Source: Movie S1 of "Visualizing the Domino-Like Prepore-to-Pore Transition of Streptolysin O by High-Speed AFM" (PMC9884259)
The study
The author films purified streptolysin O (SLO), a pore-forming protein of Streptococcus pyogenes, on artificial membranes to learn how its subunits work together. Earlier work showed that SLO forms arc- and ring-shaped oligomers in two height states: a taller prepore (about 11 nm by electron microscopy) and a lower pore (about 6 nm).

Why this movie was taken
It is part of the basic description of wild-type SLO. No cells are present. SLO was added to the liquid cell at 0.2 µM, over a supported bilayer of 40% DOPC and 60% cholesterol on mica. There is no fluorescent marker; in this single-panel height map, brighter should mean higher, though no height scale is printed. The scan is 160 × 160 nm, 200 ms per frame, with printed clock 0 to 1 s. Scale bar 40 nm.

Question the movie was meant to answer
Do the height, shape or position of individual oligomers change during this second, and if so, how?

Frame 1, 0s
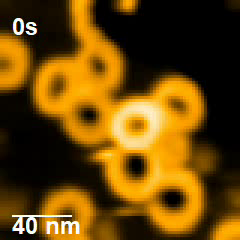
Streptolysin O monomers bind membrane cholesterol through domain 4 and join side by side into arcs and rings. In related cholesterol-dependent cytolysins, helical bundles in each subunit then unfold into β-hairpins and the assembly drops toward the membrane as a barrel is inserted, which is why prepores stand taller than pores. With no cells here, only protein and a cholesterol-rich bilayer can drive that change. The movie tests whether any one oligomer changes height, shape or place within a second.

Assembly is already well advanced: most oligomers are closed or nearly closed rings roughly 30 to 35 nm across (somewhat widened by the tip), packed edge to edge in a cluster, and a curved strand joining one ring at the upper edge may be an arc. The SLO population is in two height states. One ring at the cluster's centre stands clearly above its neighbours, so it is probably a prepore among pores, although without a height scale a ring raised by crowding cannot be excluded. The tall wall hides the upper rim of the oligomer just below it, so that one could be a ring or an arc. The lumens also differ, some reaching background level and others shallower, but this alone does not show which have perforated the bilayer. A short, sharp projection beside the oligomer below the tall ring spans only a few scan lines, so it may be a mobile subunit or small oligomer caught briefly, or tip disturbance.

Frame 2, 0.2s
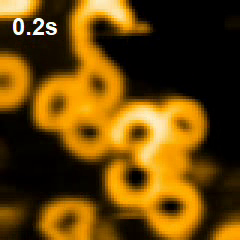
The tall streptolysin O oligomer at the cluster's centre has changed shape and lost part of its height. Its lower-left wall now sits near pore level and is notched, with a shallow gap beneath it, while the upper left, top and right side stay high, with a tail reaching the oligomer below. Its lumen is deeper. Lines that cross the low left wall also cross the high right side, so a whole ring dropping between scan lines does not explain this. Probably some subunits descended, or the ring opened and its lower end swung outward, although tilting or tip force could look similar.

All oligomers shifted the same way, mostly drift, but this one moved 6 to 8 nm less than its neighbours beside it, suggesting deformation or local displacement. The neighbouring rings kept their height.

Drift exposes a tall-crowned arc with one lower limb, and another tall object, so the central ring was not the only tall assembly. The short projection is gone, consistent with something transient.

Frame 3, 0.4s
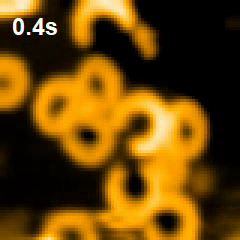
The central streptolysin O oligomer is probably still descending in part, and has opened from a near-closed ring into a hook. Its left side now matches its pore-height neighbours and its crown has fallen to only slightly above them, while the right side and lower end stay tall. Subunits may be dropping in sequence along the strand, although a tall arc sliding against a lower one, tilt or tip force could look similar. Its lumen and crown moved 5 to 7 nm toward the upper arc, while the rings on either side moved 2 to 5 nm the opposite way, so drift alone does not explain this.

The former tail has curled toward the lumen, uncovering a gap in the assembly below, which now looks like an open arc. Pore-height material also bridges this lower arc to the ring at the bottom left.

The upper arc has also moved or been remodelled: its left limb no longer reaches the ring beneath, while its right side ends in a longer, slightly pinched segment. This could be rotation of the arc, or loss at one end and attachment of a small oligomer at the other. Its crown remains tall. The other rings kept their height.

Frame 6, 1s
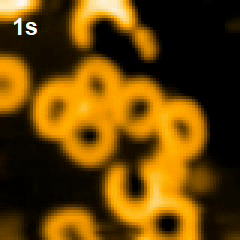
The central streptolysin O oligomer has lost its remaining height and closed into a ring, and it did so abruptly. From 0.4 to 0.8 s the hook held: its tall right side and lower end covered an almost constant area and its lumen stayed within 2 nm. Then, between 0.8 and 1 s, all of the tall segment disappeared and the whole rim matched its pore-height neighbours, as expected if the prepore-to-pore transition is complete. The descent was therefore stepwise: the left side was low by 0.4 s, a part-lowered state lasted at least 0.4 s, and the rest went within about one scan, too fast to tell whether those subunits fell together or in rapid sequence. In listeriolysin O, insertion completed within seconds was taken as cooperative [PMC4841516]; the pause here suggests any cooperation need not span a whole oligomer at once. The lower end probably swung in to close the hook, though loss of the tall segment and closure of the lower arc alone would look similar.

In the same final 0.2 s the lumen moved about 11 nm and the crown 9 nm toward the upper arc, while adjacent lumens moved about 4 nm or less, leaving membrane-level surface where the tall end had been. The oligomer therefore shifted as it closed. Height alone cannot show that lipid has cleared from the pore.

The upper arc stays tall-crowned with its pinched segment, so descent is not synchronised between oligomers. The lower arc remains open; its bridge to the bottom-left ring was already gone at 0.6 s, so it was probably mobile protein caught briefly.

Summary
Streptolysin O binds cholesterol and assembles into arcs and rings. Related toxins then insert a β-barrel as the assembly drops, which would explain the two heights here. At 0 s most oligomers were already at the lower, pore-like level, with one tall, probably prepore, ring at the cluster's centre. By 0.2 s its lower-left wall had dropped and notched. By 0.4 s it was a hook, low on the left, nearly so at the crown, but tall on the right and lower end. The hook then held this form to 0.8 s, and by 1 s it was a closed ring at its neighbours' height, so all of its remaining descent fell within about 0.2 s. Its subunits probably dropped in two steps separated by a pause, and the oligomer shifted about 10 nm as it closed. The upper arc kept a tall crown from 0.2 s to 1 s, although it detached from the ring beneath by 0.4 s. The assembly below the central one proved to be an open arc, while most other rings kept their height and, apart from shared drift, their arrangement.

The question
Yes. One oligomer changed height, shape and position: it went from a tall ring (0 s) through a partly lowered ring (0.2 s) and a half-tall hook (0.4 to 0.8 s) to a low ring (1 s). Its lumen moved roughly 25 nm relative to the rings beside it, so drift is not the cause. The upper arc changed shape between 0.2 and 0.4 s without losing its tall crown. The movie clearly shows that individual oligomers can change within a second, but only partly shows how. A stepwise prepore-to-pore descent fits best, with a part-lowered state lasting at least 0.4 s and an abrupt finish whose internal order one scan cannot resolve. In Movie S2, filmed with the same settings, a tall assembly likewise became a C shape (0.6 s) and stood almost entirely at pore level one frame later, so abrupt loss of height is not unique to this oligomer. Yet loss of a tall segment, a sliding arc, tilt or tip force remain possible. With no printed height scale, these events cannot establish the mechanism or show perforation.

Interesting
First, the central oligomer travelled nearly its own diameter while its neighbours kept their arrangement, and a large part of that came with the final drop. Insertion may free or push an assembly, or the final ring may be partly a different arc. In suilysin, prepores are highly mobile on the membrane [PMC4381977]. The movement is clear, its cause uncertain. Single-subunit labels, varied tip force and prepore-locked mutants could separate these.

Second, part-tall states persisted: the hook for at least 0.4 s before it fell, and the upper arc, with a tall crown and lower limb, from 0.2 to 1 s. Each may be a stalled, mixed-height oligomer, or two arcs joined. The persistence is clear, the interpretation only moderately likely. Longer movies with height profiles, and mixtures of wild-type and locked subunits, would test it.

Third, lumen depths differed among similarly low rings and largely persisted, and the open lower arc also had a deep lumen. Some rings may retain lipid while an arc has cleared it, but narrow lumens also limit tip access, so confidence is low. Sharper tips, lumen-width controls and conductance recordings could help.

